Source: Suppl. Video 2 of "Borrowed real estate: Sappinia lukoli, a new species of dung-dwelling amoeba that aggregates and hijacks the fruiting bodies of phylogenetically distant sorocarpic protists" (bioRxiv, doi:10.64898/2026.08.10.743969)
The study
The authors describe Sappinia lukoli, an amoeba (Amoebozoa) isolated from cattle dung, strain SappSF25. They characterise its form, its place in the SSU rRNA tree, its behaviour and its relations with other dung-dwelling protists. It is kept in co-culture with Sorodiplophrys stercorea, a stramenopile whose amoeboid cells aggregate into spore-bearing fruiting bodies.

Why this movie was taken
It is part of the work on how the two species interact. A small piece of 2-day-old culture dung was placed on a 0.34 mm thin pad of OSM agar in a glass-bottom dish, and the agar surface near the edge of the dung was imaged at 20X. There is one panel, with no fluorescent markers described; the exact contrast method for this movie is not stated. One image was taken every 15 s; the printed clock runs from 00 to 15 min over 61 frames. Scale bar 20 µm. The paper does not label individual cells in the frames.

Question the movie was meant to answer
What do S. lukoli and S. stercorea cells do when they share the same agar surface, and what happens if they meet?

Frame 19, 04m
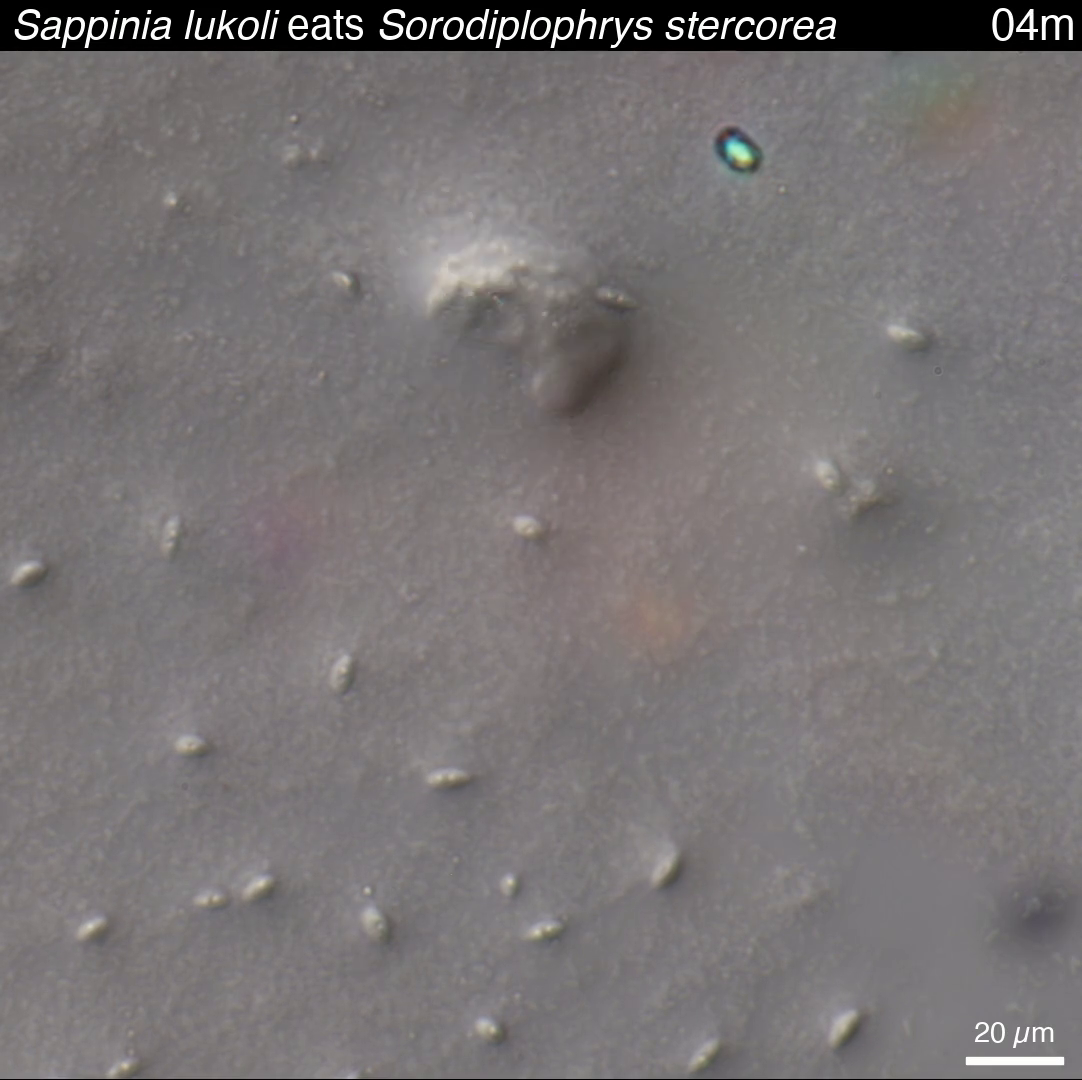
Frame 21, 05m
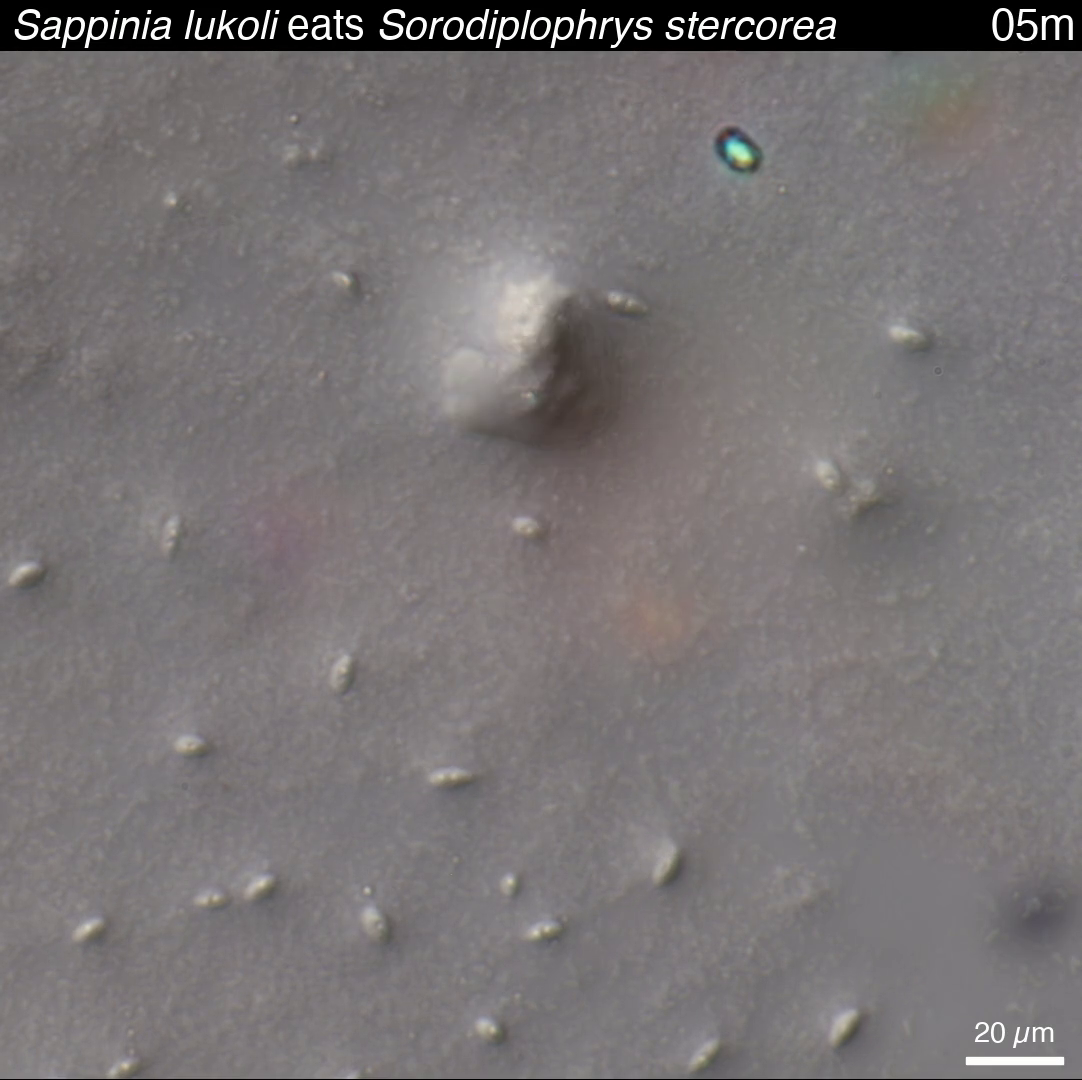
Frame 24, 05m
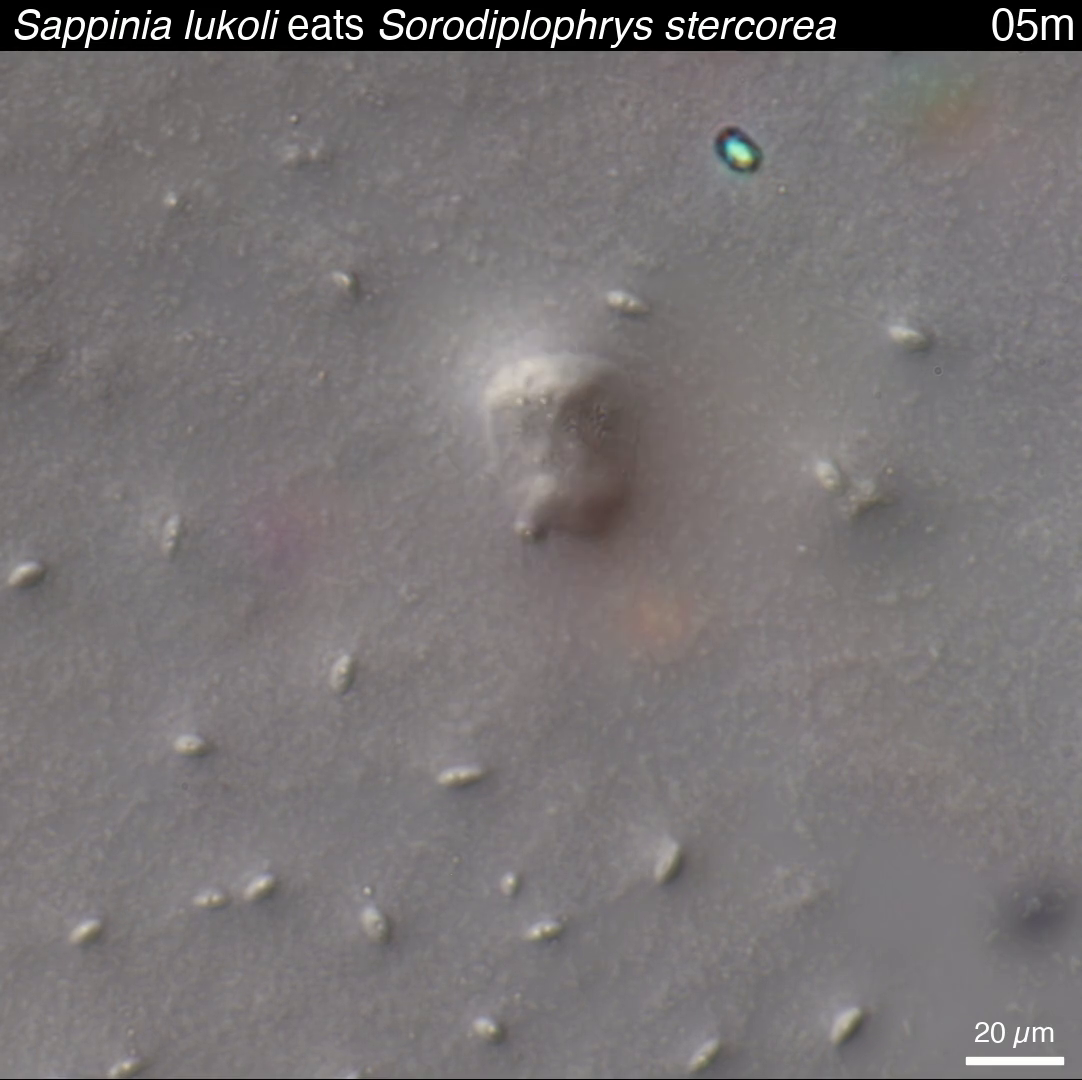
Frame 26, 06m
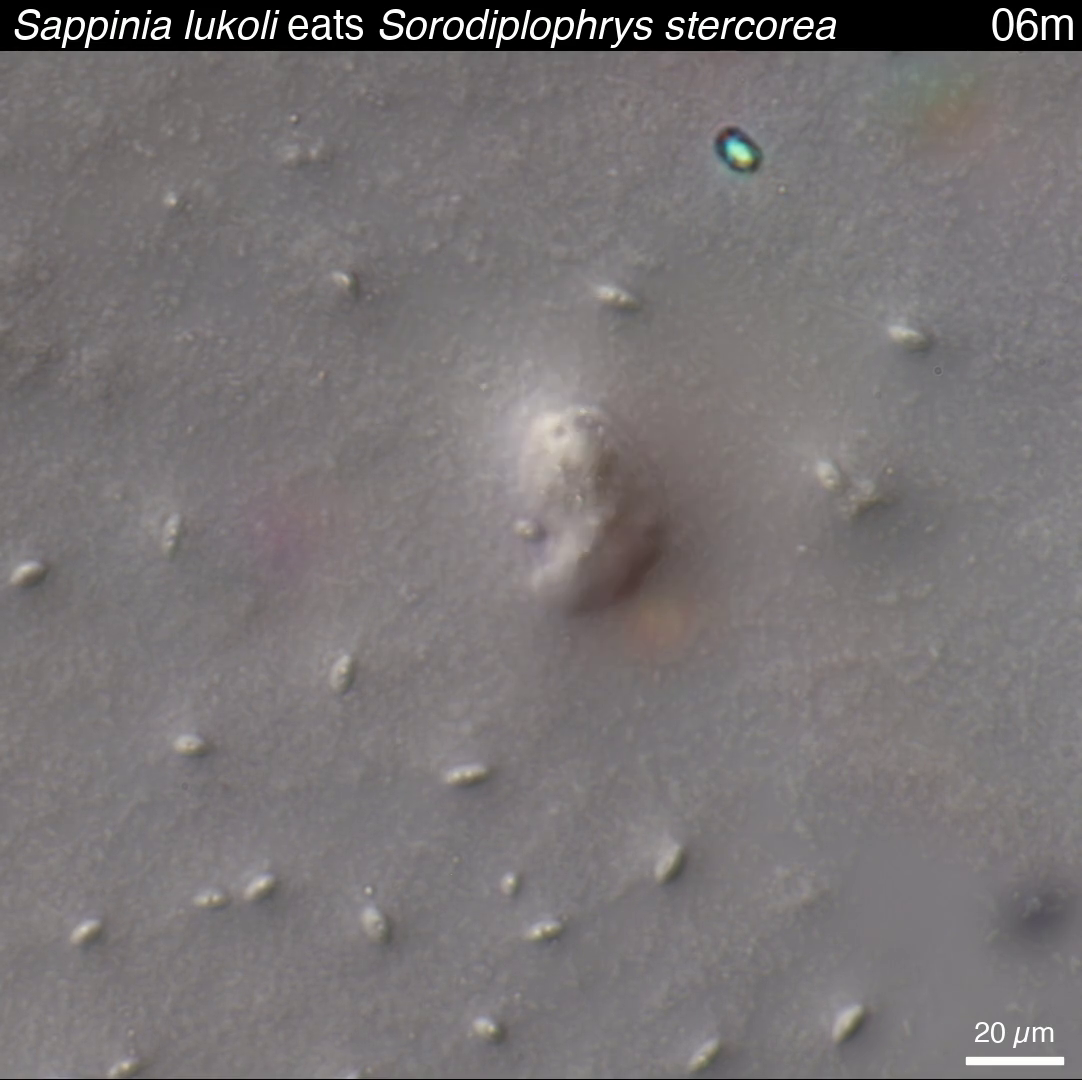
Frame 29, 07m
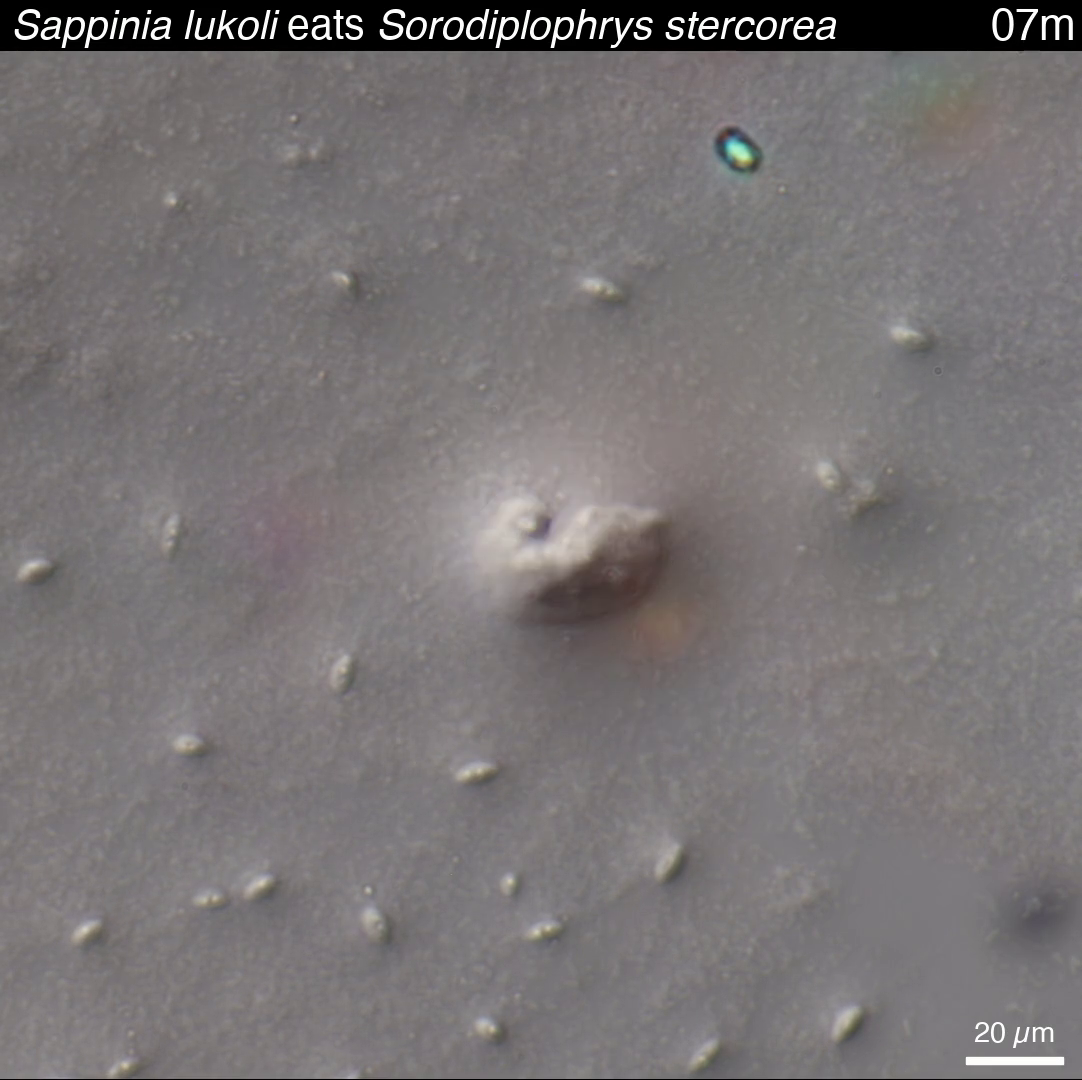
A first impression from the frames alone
Capture seems to depend on the amoeba's body moving onto the prey, not on how far lobes wrap it. The third prey appears as a small ring inside a lobe at frames 42-43, with a second projection beside it, yet it is released within about 30 s while the rear and front travel elsewhere. In both probable captures the granular rear instead moves up over the prey and the cell compacts into a dome: frames 29-33 for the second prey, about 47-50 for the fifth. The second prey is wrapped in a pocket facing the amoeba's own body, and the trailing mass closes it. One explanation is that a cup succeeds only if whole-cell contraction converges there, while a competing front starves it. This also revises my summary: lobes on both sides do not seem sufficient, and frames 42-43 may show an aborted cup. With two captures, chance remains possible.

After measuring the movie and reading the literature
Amoeba's front covered one prey before its rear
In a 15-minute movie one dung amoeba came up against eight small cells and removed two, and in one of those two meals its clear front slid over the prey about a minute before its granular rear arrived, so rear-first capture is not a rule here.

What cannot be tested first: the movie has no labels, one focal plane and 15 s steps, and the amoeba's outline is too blurred to measure how much of a prey is wrapped. Contraction, adhesion and a 'competing front' are therefore not seen.

One Sappinia lukoli cell comes close to eight small spindle-shaped cells, presumably Sorodiplophrys. Two (second, C; fifth, F) are gone afterwards: their sites match empty agar. Six remain. The first reader proposed that capture depends on the granular rear converging on the prey, not on how far lobes wrap it.

Part of this is there. The third prey (D) appears as a ring at a lobe's edge at frames 42-43 and is free by 44-45. The second prey sits in a side pocket that closes beside the granular mass at 31-33.

The central contrast fails in one of the two captures. The fifth prey was overrun by the clear front. At frame 47 it looks much as the third did at 42. Over the fifth the front went on, 8, 10 and 15 um beyond it in successive frames; over the third it reached about 6 um and withdrew. The granules lay 25 to 18 um behind the fifth prey in those frames and passed it only at 52, a minute after the front was well past. Beside the released third prey they were as near, 18-19 um. Nor does the cell's compaction tell the outcomes apart: the footprint shrank more at the released first prey than at either capture.

My alternative is plainer: prey that the cell passes wholly over or pockets are taken (2 of 2), and those it only reaches or passes beside are left (6 of 6, never lost to view). Three things weaken it. An eaten prey must vanish, so the test is partly circular. The fifth prey stays visible through the lobe until 49, hardly different from the released third, and is lost only at 50; a signal at 51 and 53 is undecided. At the lowest edge threshold the two are alike at first. Since the body does pass over both sites in the end, a late role in sealing or lifting remains open.

The paper reports only that the species eats these cells, citing this movie; no figure shows the encounters. The other movie cannot test it. Partial uptake with release is known in Dictyostelium and macrophages, and modelled. What is left as new is a handful of encounters by one cell of a new species: low interest.

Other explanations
1. Reader's model, rear or whole-cell convergence closes the cup and a competing front starves it. For: C closes against the granular mass (1 of 2), and the body does occupy F's site at 51-53, just after F is lost to view at 50, so a late sealing or lifting role is open. Against: F's front was past the prey with granules 18-25 um behind; D had granules equally near and was left; B had the granular centroid about 7-10 um away at 20-22 with a shrinking footprint and was left. As the deciding factor about 15%.
2. Travel direction alone: the cell happened to run over F and beside the rest. For: E and H were at most grazed (match never below 0.98 and 0.96). Against: C was held in a bent pocket for about 1 min. Overlaps with the best explanation; about 25% as sufficient.
3. Prey identity or adhesion. For: A and D look duller before contact. Against: B, E, G and H are bright and were left. About 15%, not exclusive, untested.
4. Chance: 2 of 8; many traits would separate two from six. Not excluded.
5. Artefact (halo, compression, prey hidden not removed): rejected for the outcomes, since C and F sites match empty agar at the end; not excluded for exact edge positions.

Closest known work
Nearest: PMC3022777 (passages opened), Dictyostelium with budded yeast: cups advance, stall, retract, and particles are released; myosin-II mainly at retracting cups on release, with slight enrichment as the phagosome closes. Same: partial uptake then release beside full uptake. Differs: species, prey, labels.
PMC8585483 (passages opened), macrophages: failed uptake and sudden release are common with soft targets; myosin-II acts late, in cup closure. Same: completed vs forfeited uptake; it supports a late contraction in general. Differs: cell type, coated particles.
PMC2991294 (passages opened): zipper model, uptake completes or stalls around half-engulfment. Same: completeness separates outcomes. Differs: model and fibroblasts.
PMC7614961, PMC13142426 (cup closure): seen in search only, not opened. Searches 12 and 16 returned no Sappinia feeding study; Naegler 1909 on S. diploidea eating amoebae is cited in the source, not opened. Left as new: only these individual encounters in this species.

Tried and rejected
Whole-cell masks at four thresholds: too blurred by the halo for wrapped fraction; compaction follows neither outcome. Granule centroids for C were contaminated by the prey or by excluding its surroundings (not used). Granule centroids for F differ between methods (24.9, 17.0, 16.5, 13.1, 8.3, 3.1 um distance at 47-52; a check: 24-48 um, affected by the exclusion zone); all keep the rear behind at 47-49. My first count of six contacts missed G and H, and my statement that F was hidden by 49 was wrong: it is lost to view at 50. Spot signal agrees on outcomes, but its windows can include neighbours, so a check is preferred.

